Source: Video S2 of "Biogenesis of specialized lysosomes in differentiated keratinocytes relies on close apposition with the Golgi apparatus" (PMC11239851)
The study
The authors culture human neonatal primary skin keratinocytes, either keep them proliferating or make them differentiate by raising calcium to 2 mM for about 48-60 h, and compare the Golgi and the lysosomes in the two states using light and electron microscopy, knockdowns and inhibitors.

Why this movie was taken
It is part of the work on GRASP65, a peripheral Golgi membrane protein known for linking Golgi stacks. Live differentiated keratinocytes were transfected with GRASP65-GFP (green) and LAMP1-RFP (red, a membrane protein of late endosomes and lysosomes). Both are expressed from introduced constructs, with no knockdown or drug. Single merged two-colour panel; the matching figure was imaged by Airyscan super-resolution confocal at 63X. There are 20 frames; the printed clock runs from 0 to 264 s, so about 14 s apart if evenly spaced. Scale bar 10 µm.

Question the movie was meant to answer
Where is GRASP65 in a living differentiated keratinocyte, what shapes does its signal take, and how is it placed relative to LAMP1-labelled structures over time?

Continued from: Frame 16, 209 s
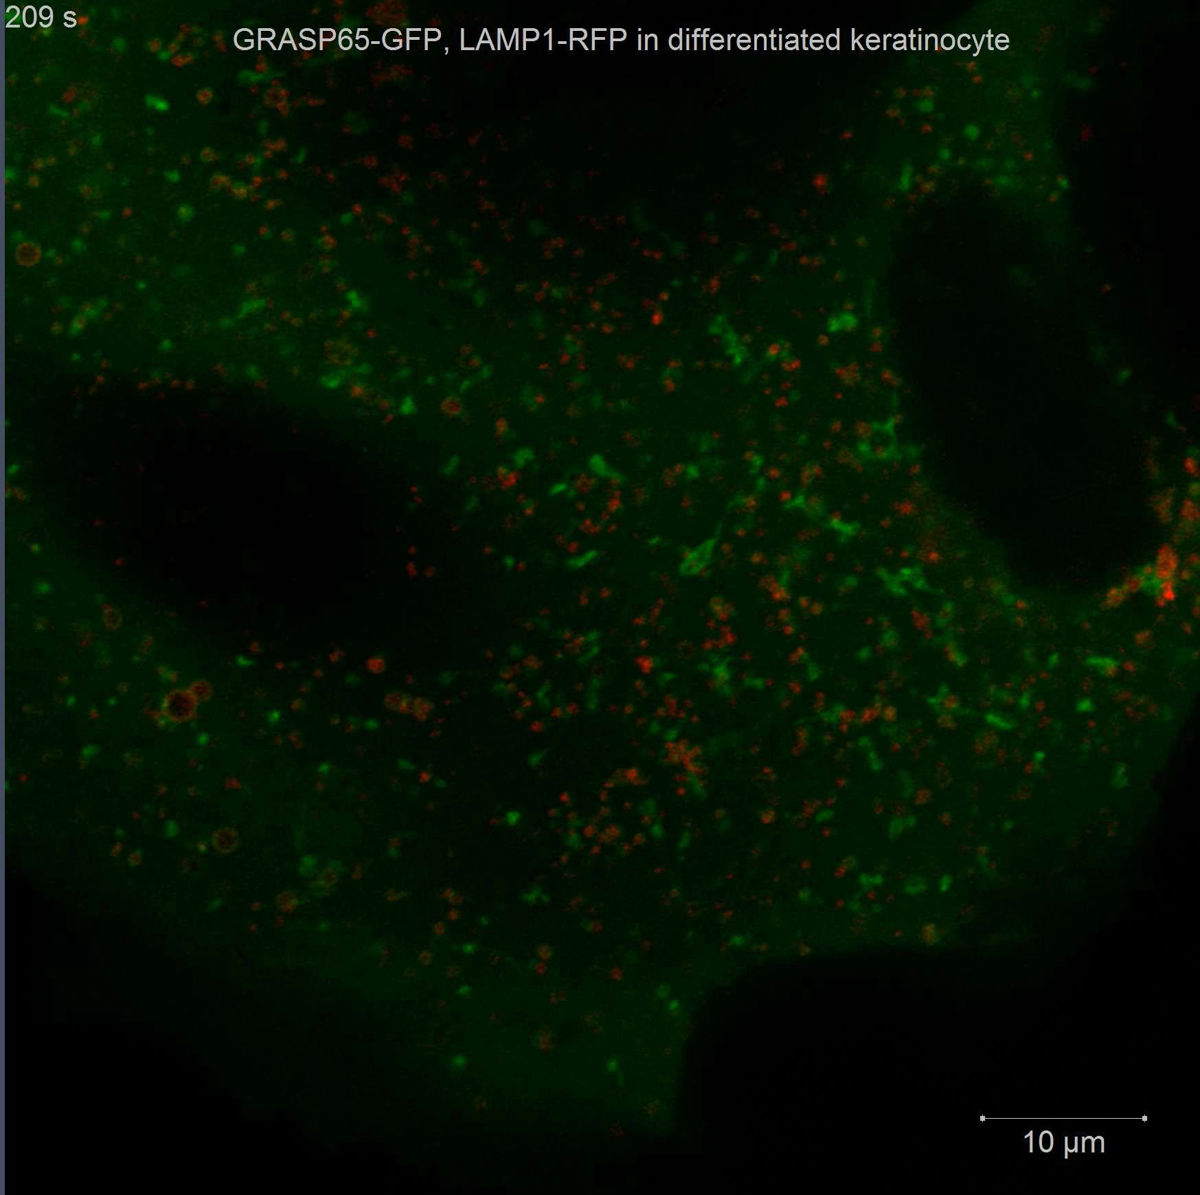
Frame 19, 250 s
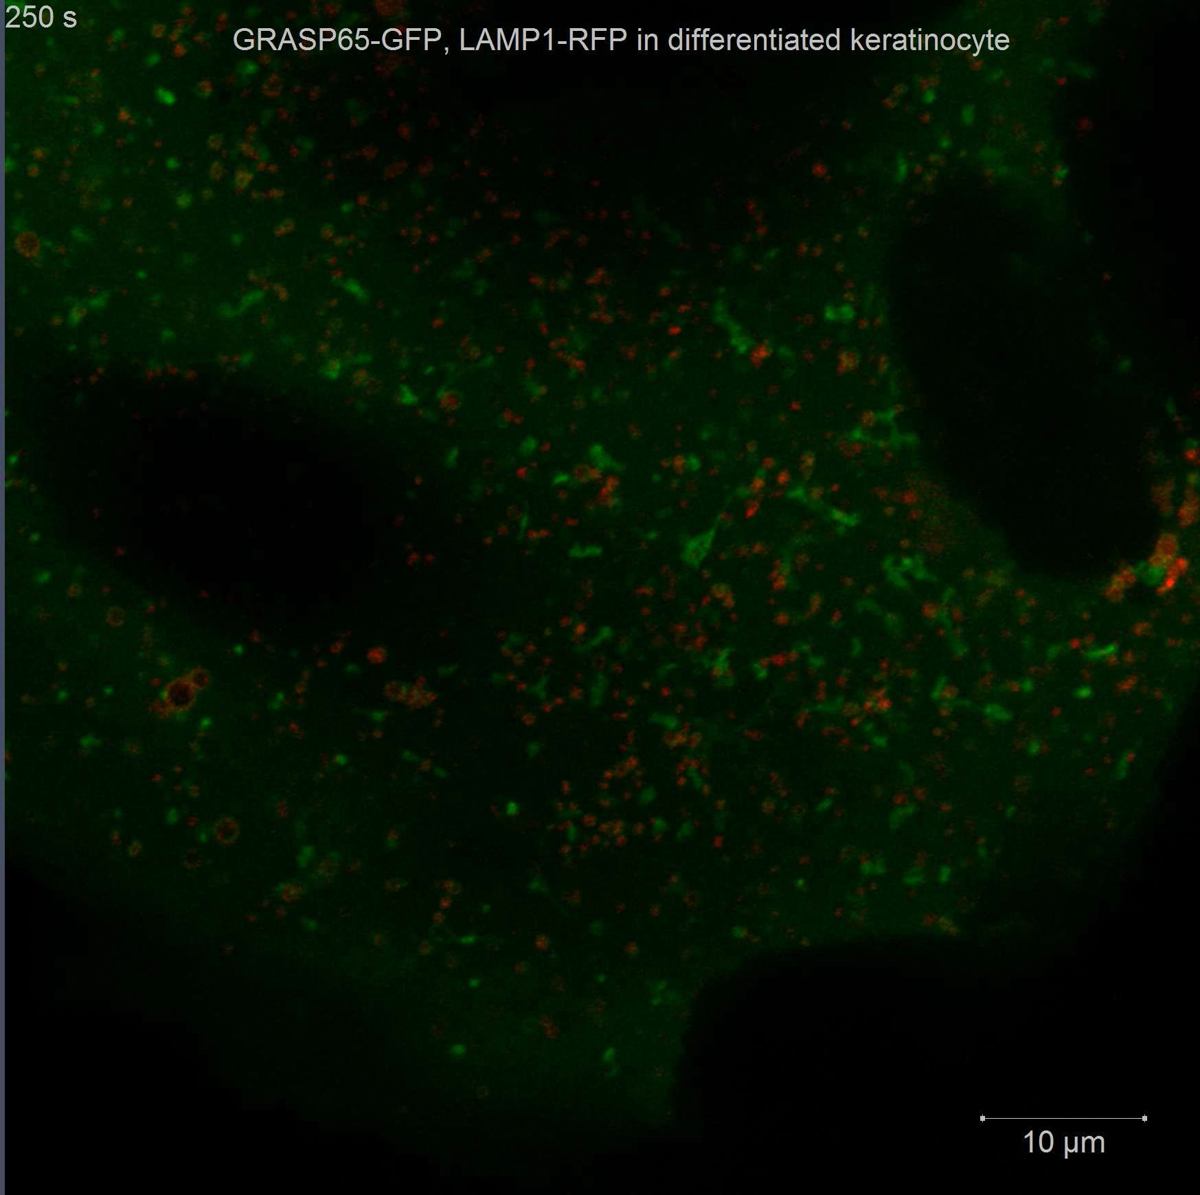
The dispersed Golgi pieces keep flexing around stable positions, and their thin links hold. The branched thread, weakest at 195 s, keeps a bridge between its bright parts at 223, 236 and 250 s, so its thinning was not separation. The strand from the bright body to its left also persists in the same direction and still reaches the neighbouring punctum. Below the right-hand nucleus, a rod about 2 µm long folds into a compact arc about 1.8 by 1.3 µm at 223–236 s and is straight and narrower again at 250 s, consistent with an elastic membrane that bends and recovers.

The LAMP1 body that had drifted from the gap toward the upper piece's neighbour is joined by others, and a LAMP1 group fills that gap at 236 s and rests on the lower end of the upper GRASP65 piece at 250 s. At the cup-shaped mesh touching the right-hand nucleus, a LAMP1 body stays against the upper arm while others come and go below. The hook still holds LAMP1 signal, and the GRASP65 body in the juxtanuclear lysosome cluster persists despite small rearrangements around it. Lysosomes thus seem to exchange at some sites but stay at others; a physical tether remains unproven.

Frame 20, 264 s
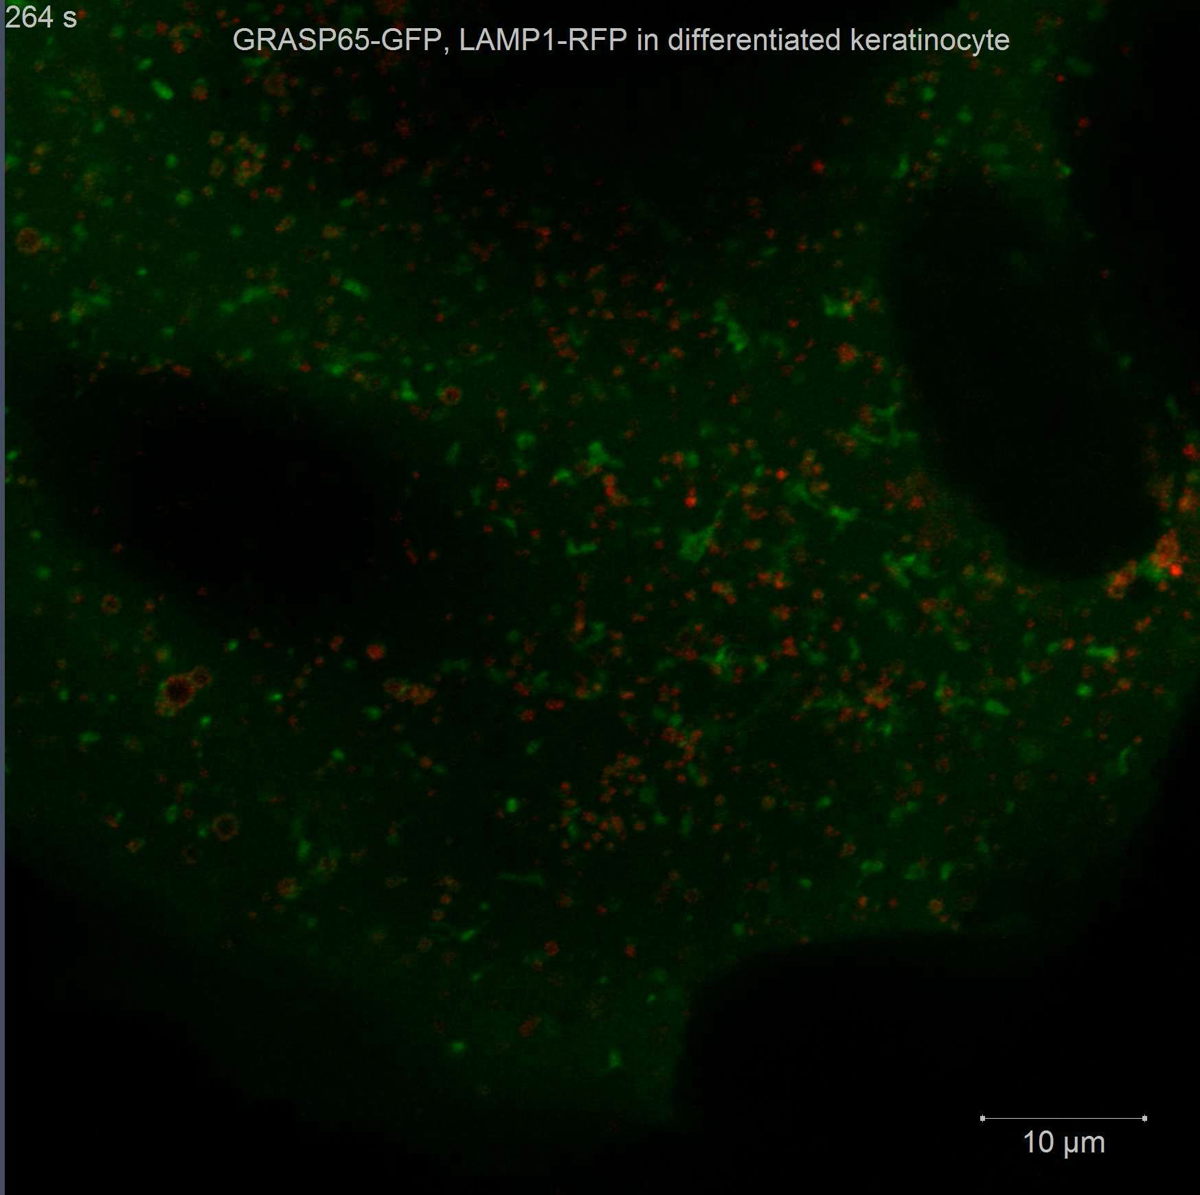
The Golgi pieces end the movie as they began, dispersed and flexing around fixed positions, with no ribbon formed in 264 s. Over these last 14 s, a compact branched GRASP65 body in the lower cytoplasm between the left-hand nucleus and the lower cell edge is drawn into a straight thread about 3 µm long. It had kept nearly the same size since 209 s, so the change is abrupt and fits a sudden pull, probably by a motor. The rod below the right-hand nucleus keeps its straight form, and the bright body left of the branched thread keeps its strand.

The LAMP1 group seen against the lower end of the upper GRASP65 piece at 236 and 250 s is no longer there. LAMP1 signal had occupied or bordered that gap since 139 s, so this contact was prolonged but not permanent, unless the lysosomes left the focal plane. The GRASP65 body in the juxtanuclear cluster still lies between lysosomes, and the hook still holds a LAMP1 body. The movie thus supports scattered, mobile-edged Golgi membranes with both brief and lasting lysosome contacts; tethering, cargo exchange and GRASP65's role in either remain untested here.

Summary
In this calcium-differentiated field, GRASP65 marks Golgi membranes that are probably dispersed. They lie as puncta, rods and branched pieces among many LAMP1-bearing late endosomes and lysosomes. The whole field drifts steadily by about 3.6 µm; once that is allowed for, the larger GRASP65 bodies stay within about 0.5 µm of their places and never gather into a ribbon in 264 s. Their edges keep remodelling. The upper piece has two tubules at 42 s, loses one by 56 s, regrows the other from 111 s and withdraws it by 153 s. A thread near the lower edge lengthens from about 5 to 9 µm between 84 and 167 s, and a compact body is drawn into a 3 µm thread at 264 s. Some links are stable: the strand from the bright body left of the branched thread is continuous from 125 to 264 s. Motors pulling against membrane tension from anchored bodies would explain this, but neither motors nor microtubules are labelled. Small lysosomes change neighbours within tens of seconds, whereas the large rings and the juxtanuclear cluster barely move. Both signals fall by more than half, largely from bleaching, so late losses are weak evidence.

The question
The movie answers this partly. It clearly shows where GRASP65 is and what shapes it takes: every frame has scattered pieces reaching the periphery, plus a diffuse, probably cytosolic pool, and 84 to 167 s best show meshes, hooks and threads. Across the field, about 25–33% of GRASP65 pieces have LAMP1 within 0.6 µm at a given time, against about 27% for nearby displaced positions, so crowding can explain most encounters. A few sites stand out. The hook holds a LAMP1 body and the juxtanuclear piece sits among lysosomes in every frame, and the cup-shaped mesh keeps LAMP1 inside to 181 s, then on its upper arm. LAMP1 bodies sit beside the upper piece from 139 s but are gone at 264 s. Whether the two share membrane, are tethered or are caged together is not resolved. In the companion proliferating-cell movie, GRASP65 lies as short pieces close around the nucleus with LAMP1 beside them. That fits dispersal on differentiation, but one overexpressing field of each kind, without another Golgi marker, cannot show cause.

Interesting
1. One GRASP65 strand, about 2 µm long, joins the same two bodies from 125 to 264 s while nearby tubules come and go. It could be a membrane bridge or a tubule held along a microtubule. I am confident of its persistence, less of the cause. Label microtubules, bleach one end to test for exchange, and add nocodazole or a kinesin inhibitor.

2. A GRASP65 hook holds a LAMP1 body from 0 to 264 s as its own shape changes. It could be a contact site or simple caging, and replacement by another lysosome between frames is possible. I am confident of the association at this site, unsure of its meaning. Image faster in full z-stacks, tag endogenous proteins, and examine the same site by electron microscopy.

3. Two nuclei lie in apparently continuous cytoplasm, yet the dense lysosome cluster sits beside only the right-hand one, where the diffuse GRASP65 signal is also brighter. It could mark a single microtubule-organising centre in a binucleate cell, although two abutting or overlapping cells with different expression remain possible. Confidence is low. Stain membrane, pericentrin and endogenous LAMP1, and take full z-stacks.

